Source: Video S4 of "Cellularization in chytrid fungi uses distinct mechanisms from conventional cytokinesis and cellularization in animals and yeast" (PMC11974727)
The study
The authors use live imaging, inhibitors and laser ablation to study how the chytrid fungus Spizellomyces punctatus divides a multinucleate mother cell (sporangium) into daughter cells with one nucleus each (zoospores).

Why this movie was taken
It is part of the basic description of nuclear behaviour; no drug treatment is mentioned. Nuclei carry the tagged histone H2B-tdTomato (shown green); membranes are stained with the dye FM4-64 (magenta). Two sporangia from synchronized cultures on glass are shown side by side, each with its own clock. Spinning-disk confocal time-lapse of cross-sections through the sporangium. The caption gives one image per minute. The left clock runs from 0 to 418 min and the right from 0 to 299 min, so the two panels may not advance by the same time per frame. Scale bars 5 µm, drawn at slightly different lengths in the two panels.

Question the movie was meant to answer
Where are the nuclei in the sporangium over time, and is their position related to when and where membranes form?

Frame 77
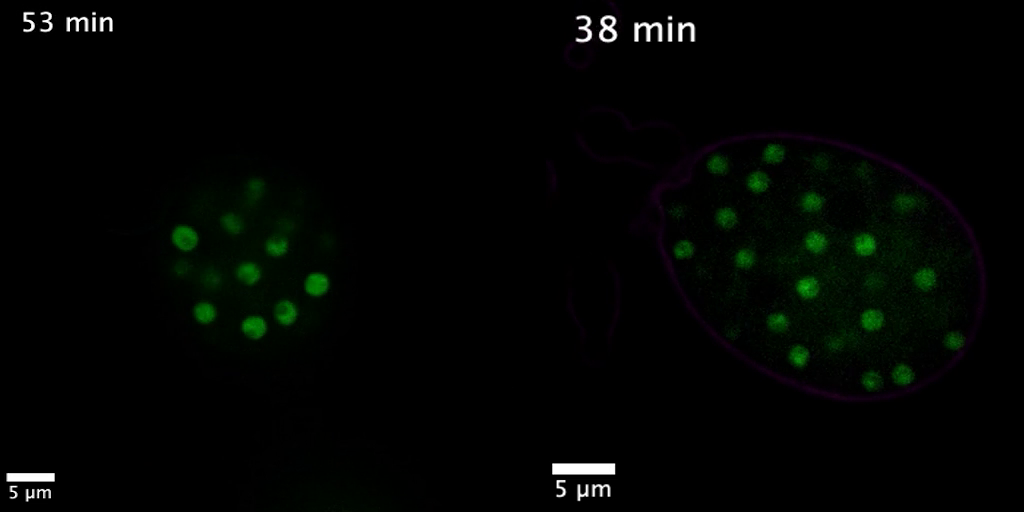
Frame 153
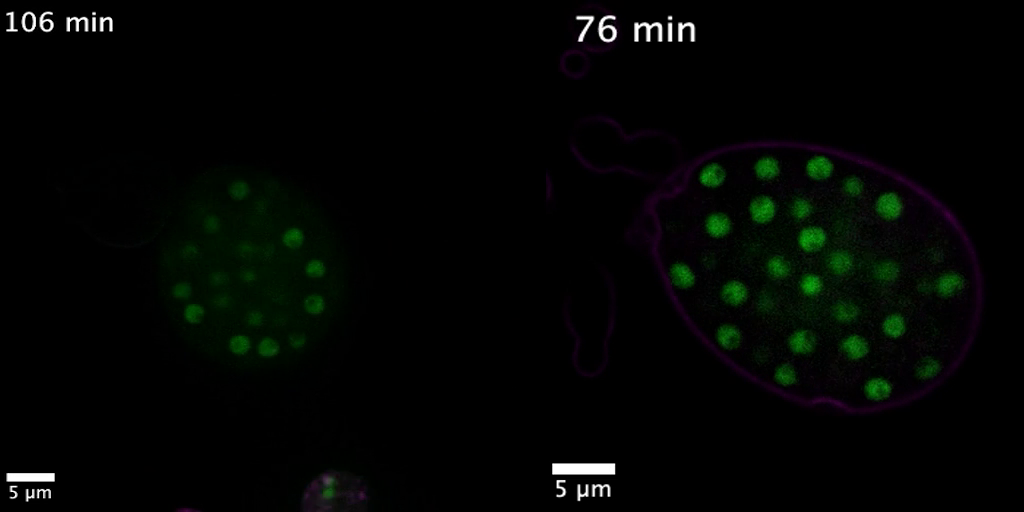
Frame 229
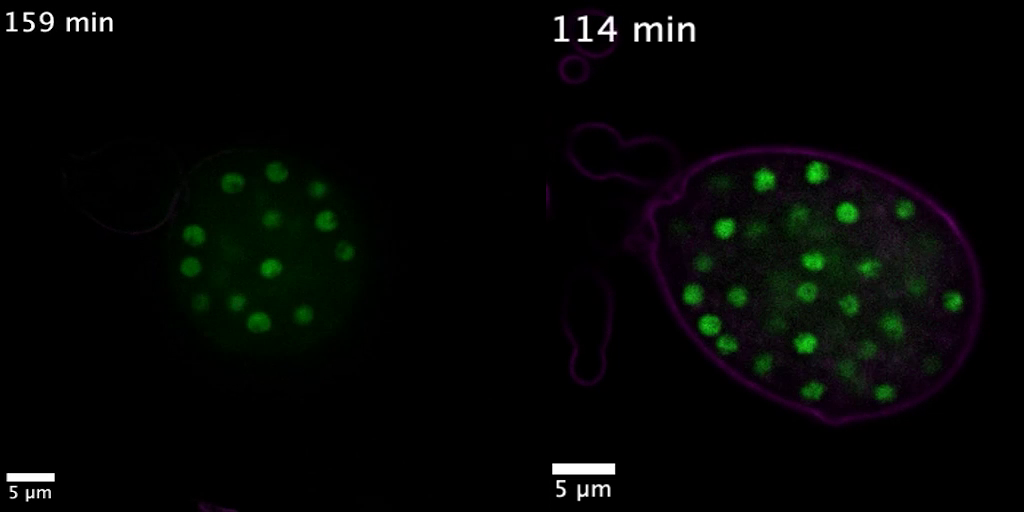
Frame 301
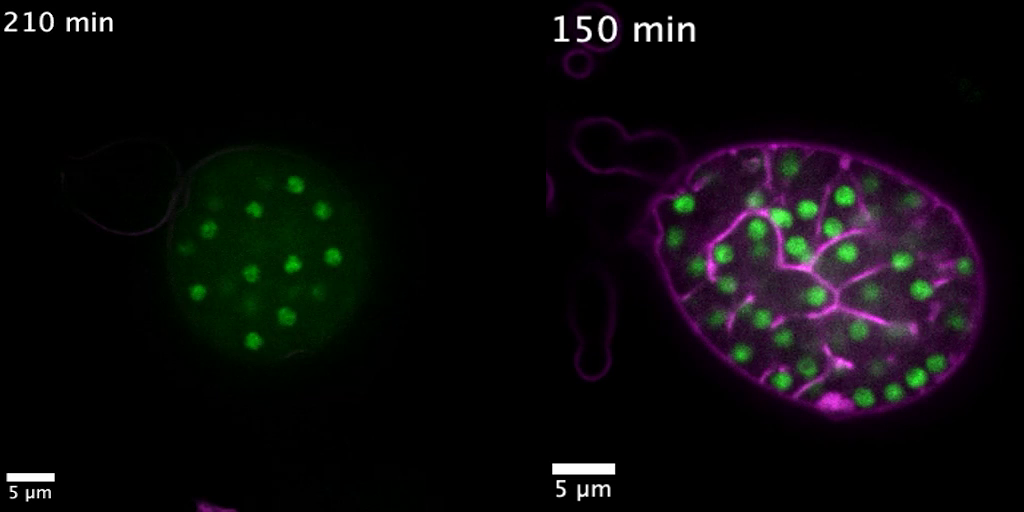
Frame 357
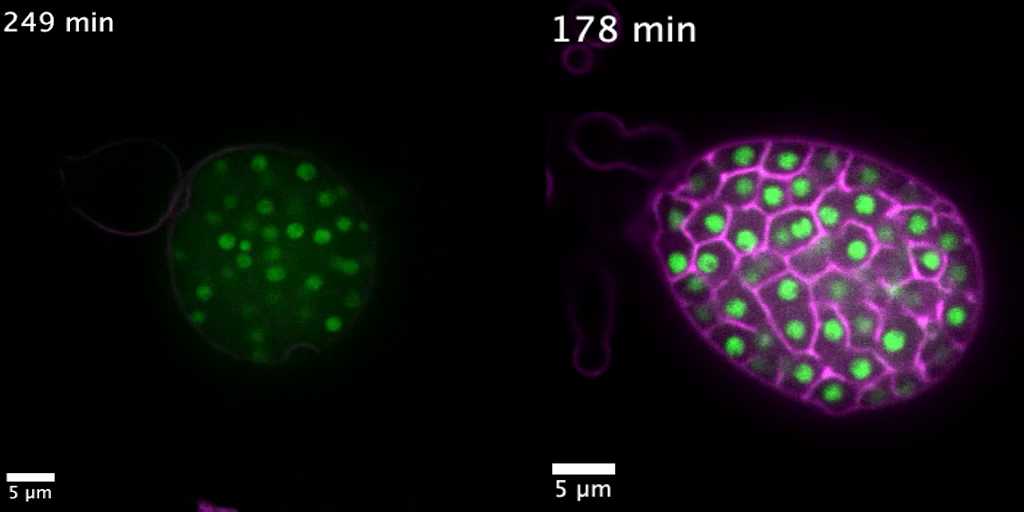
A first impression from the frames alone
A single surface fold marks each sporangium about an hour before membrane starts to gather. The right cell has one small FM4-64 fold at its edge by about 59-76 min. This is in the interphase before its last mitosis, about 50-65 min before cortical patches appear at 126 min. The same site becomes pointed by 111 min, takes the brightest patch, and is later the exit papilla. The left cell shows a small curved indentation at its lower edge at 226-250 min, after its second-last mitosis and again about 40-60 min before patches at 287 min. If the two structures are equivalent, the cell chooses its discharge site, and perhaps commits to cellularization, one nuclear cycle before any nucleus or internal membrane shows it. Commitment would then precede cortical nuclear placement. Equivalence is inferred, and weak early staining in the left cell could hide an older fold.

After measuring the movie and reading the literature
Surface dent precedes membrane formation in chytrid cells
In both chytrid mother cells of this movie one patch of the surface dents inward over an hour before dividing membranes form, and in one of them it then bulges outward; this is probably an early exit papilla, but no daughter cell was seen leaving there and nothing shows that the cell has committed to dividing.

What cannot be claimed comes first. Discharge through the site was seen in 0 of 2 cells, the wall is unstained, and no cell with a fold that fails to cellularize is available. The structure is therefore only probably a discharge papilla, and commitment is untested.

The structure itself is real. In the right sporangium the edge is smooth until about 46 min, dents inward from about 51 min to about 0.6 µm, reverses at about 96-100 min and is an outward point from 100 min. The last mitosis follows at 115-121 min and the first bright patches at 125-128 min. The dent leads the patches by about 75 min.

The left sporangium has a deeper arc, 1.1-1.4 µm, enclosing an unstained lens. It is visible by 198-209 min, before the mitosis at 214 min, so the first reader's order is wrong for this cell and true onset is unknown. It vanishes at about 279 min in one image step, but that step has the lowest nuclear correlation of its neighbourhood, which fits a focal shift. It is not seen to become a point.

Of four cells followed in two movies, three have a local site before the patches, two an inward dent, and one a dent turning into a bump. Media-6 left has two outward bumps, starting about 35 min before patches and without a dent; media-6 right has none in the plane. 'Single' is thus not general, and one optical section misses sites above and below.

The best explanation is early building of the discharge papilla, with wall or plug material pushing the membrane in. Papillae are known in this species, described as developing during cellularization, and a pore plug is known in another chytrid. Only the earlier start and the inward phase remain as possibly new. Stress-induced retraction of the membrane is the main rival.

The idea of commitment one nuclear cycle ahead is weak: the site appears at different points of the nuclear cycle in three cells, and in media-6 left some spindles reappear after furrows have begun.

The source paper mentions discharge pores and shows the structure unlabelled in Figs 2 and 3, but neither plots it (Fig S1) nor includes it in the model. A wall stain in 3D from early growth to release would settle identity and timing.

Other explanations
1. Commitment one nuclear cycle ahead (reader), about 0.1, untested. For: the site leads the patches in 3 of 4 cells. Against: the onset is not at one fixed cycle position. Main right starts about 15 min after its second-last mitosis; main left is present before its second-last mitosis; media-6 left appears at or just after the synchronous mitosis at about 85 min, about 35 min before patches. In that cell some spindles reappear about 142 min, after furrows have begun (Fig 3A), so 'last mitosis' is not a clean landmark there.
2. Membrane retraction or blistering from dye, light or osmotic stress, about 0.2. For: long imaging, wall unstained, absent in media-6 right. Against: one fixed site for 45 min or more; both main cells cellularize; the right one becomes an outward point.
3. Neighbouring particle, about 0.03: nothing seen outside, arc continuous with outline.
4. Focus change: likely contributor to the left arc's sudden loss and possibly its first appearance; unlikely for the smooth signed change in the right cell (about 0.05).

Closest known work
PMC7213984 (opened) is nearest: same species and H2B strain family; its Fig 1 legend says nuclei cellularize 'while the sporangium develops discharge papillae', after mitosis halts. Same structure. What is left as new is only timing and shape: a site visible before cellularization in 3 of 4 cells, and an inward phase in 2 of 4.
PMC8887899 (opened): Rhizoclosmatium globosum, fibrillar discharge plug (49.7 µm3) blocking the pore; mature stage, no onset.
PMC11210171 (opened): other chytrids, one to several discharge papillae at maturity; no live timing.
PMC12659703 (opened): no match for papilla, discharge or plug.
PMC11974727 (source, opened): images it, does not describe it.

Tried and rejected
Automatic nuclear count/area was too noisy; mitoses were read by eye from H2B. All-round contour failed for media-6 right and media-7 panel 3; an unwrapped edge view then showed media-6 right smooth from frame 20 to 40 and the media-6 left bump clearly, so that view does detect a visible case. Eversion of the left lens at 279 min was dropped after the focus test. My earlier statement that the media-6 left bumps come around or after its LAST mitosis was wrong: spindles reappear later. Literature searches found no timing of papilla onset against mitosis; older ultrastructure papers are probably outside the open collection, so absence means little.

